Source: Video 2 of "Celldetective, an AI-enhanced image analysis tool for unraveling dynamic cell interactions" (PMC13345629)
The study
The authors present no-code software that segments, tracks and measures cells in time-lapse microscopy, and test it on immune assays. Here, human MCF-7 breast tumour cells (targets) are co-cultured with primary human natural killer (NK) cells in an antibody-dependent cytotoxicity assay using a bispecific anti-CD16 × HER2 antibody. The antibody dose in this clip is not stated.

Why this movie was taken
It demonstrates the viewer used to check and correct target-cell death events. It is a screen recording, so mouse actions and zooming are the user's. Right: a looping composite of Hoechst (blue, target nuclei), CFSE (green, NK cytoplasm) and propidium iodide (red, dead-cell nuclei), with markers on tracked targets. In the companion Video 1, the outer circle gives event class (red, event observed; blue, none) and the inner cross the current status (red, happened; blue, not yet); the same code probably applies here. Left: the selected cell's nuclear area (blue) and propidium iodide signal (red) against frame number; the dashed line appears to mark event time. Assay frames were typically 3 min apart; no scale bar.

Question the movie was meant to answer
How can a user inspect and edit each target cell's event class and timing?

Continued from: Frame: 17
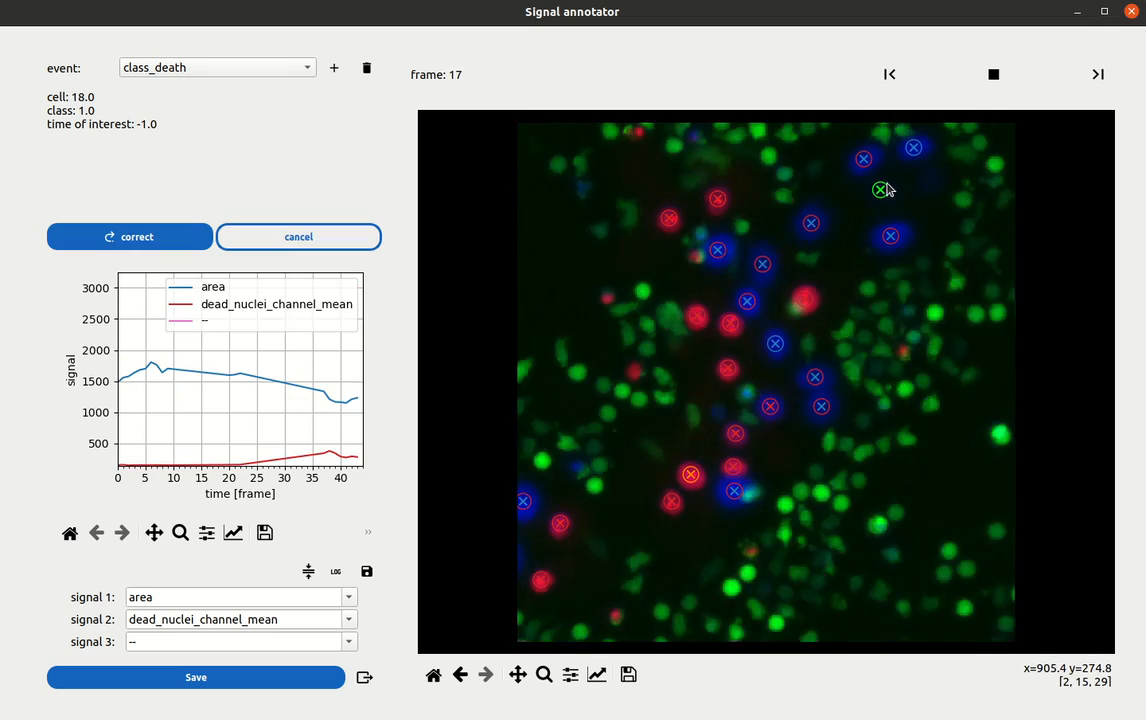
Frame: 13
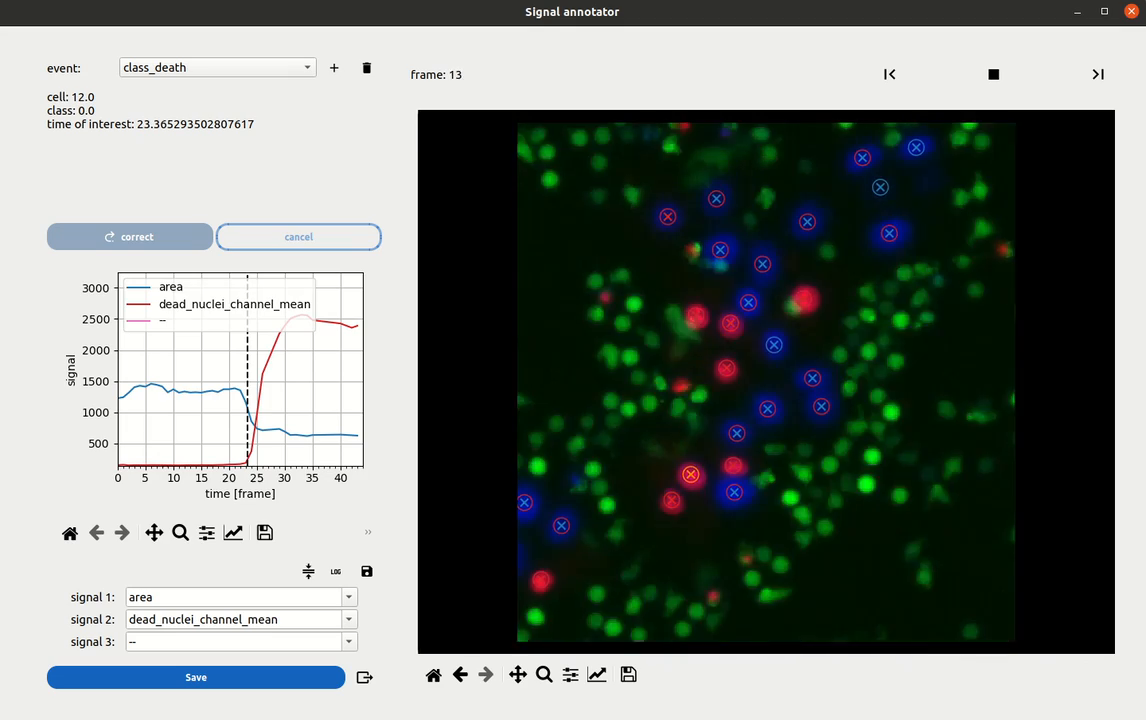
Several MCF-7 cells die in quick succession during biological frames 13-17, about 12 min at the typical interval (the loop shows 17 first, so nothing has revived). Four targets switch to dead, three of them in the largest cluster. Some are still largely Hoechst-stained at their switch, and another target, already scored dead at 13 while Hoechst-stained, is propidium iodide-filled by 17. Scored death thus starts before full dye entry.

Contact leads to very different waits. A CFSE-labelled NK cell lies against one of the four at frame 14, and that target is scored dead by 17, about 9 min later; a different earlier hit cannot be excluded. Another NK cell attaches to cell 84 at the same frame 14, yet cell 84 is still alive at 17 beside dead neighbours.

Cell 12 shows the same order later: its stable nucleus shrinks from about frame 22 and is half-size by 26, while dye entry is steep only after 24. Water loss, chromatin condensation or early granzyme action could shrink the nucleus first.

A CFSE-labelled band already lies close to the surviving flank at 13, at least 30 min before its outer targets die. Arrival alone therefore explains only part of their delay, though MCF-7 cytoplasm is unlabelled, so contact is uncertain.

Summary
A bispecific antibody links CD16 on NK cells to HER2 on MCF-7 targets; known cytotoxicity biology suggests that perforin and granzymes do the killing. The assay loops over about 44 frames, roughly 130 min at the typical interval. Of about 107 tracked targets, roughly 10 are scored dead by frame 7 (21 min), 43 by frame 20 (60 min), 61 by frame 26, 76 by frame 34 and 86 at the end. Early deaths in the largest cluster lie on the flank where a dense NK group is present from the start. Elsewhere NK cells spread out until frames 9-10, then crowd around many clusters from about frame 12; much of that cluster's opposite flank dies later, about 30 min after NK cells gather there. Survival times vary widely: cells 97, 105 and 12 have event times near frames 6.5, 19 and 23.4. Once failure starts, nuclear area falls by roughly 40-50% and propidium iodide rises more than tenfold, most of it within about ten frames. Targets filling with the dye stay filled until the loop restarts. Some tracked targets remain scored alive, although a few may be poorly followed cells.

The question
The movie answers this clearly for the workflow. Selecting a target displays its class, event time, nuclear area and propidium iodide trace, with a dashed line at the event time (cells 105, 97 and 12, clock frames 7, 20 and 13). The looping composite lets the user check that trace against the cell itself. For cell 59, clock frame 17 shows the correction panel: event, no event, else or remove, plus an editable time; the time was then changed from 7.86 to 7.0. Biological validation is only partial. Moving the time toward early nuclear shrinkage changes what "death time" means, and no independent death marker confirms it.

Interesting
1. Nuclei shrink slightly before steep dye entry in cells 59, 97, 84 and 12, while in cells 105 and 106 the two start almost together. Early water loss, chromatin condensation or granzyme action could precede full permeabilisation. Confidence is moderate, since only a few traces are shown and the lead is about one to two frames. Faster imaging with caspase or granzyme reporters, and caspase inhibition, would test it.

2. Contact times before death differ widely. Cell 84 survives about 40 min with an NK cell attached; another target lyses after at least 18 min, with its NK cell still attached long afterwards; a third may die within about 9 min. Killing may need synapse maturation, repeated hits or a different killer; in other antibody-directed assays it takes from 12 min to almost 3 h (PMC8008054). Confidence is low to moderate, because target cytoplasm is unlabelled. A membrane label, NK degranulation reporter and target calcium imaging would separate these.

3. Small objects near the largest cluster carry both CFSE and propidium iodide (frames 13-20). They may be NK cells dying after activation or through fratricide, cells dead from the start, or CFSE-labelled NK cells overlapping debris. Other CD16 × HER2 engagers caused no fratricide in one study (PMC11417942), which makes that option less likely. Confidence is low. Confocal imaging and NK-only controls with or without antibody would help.

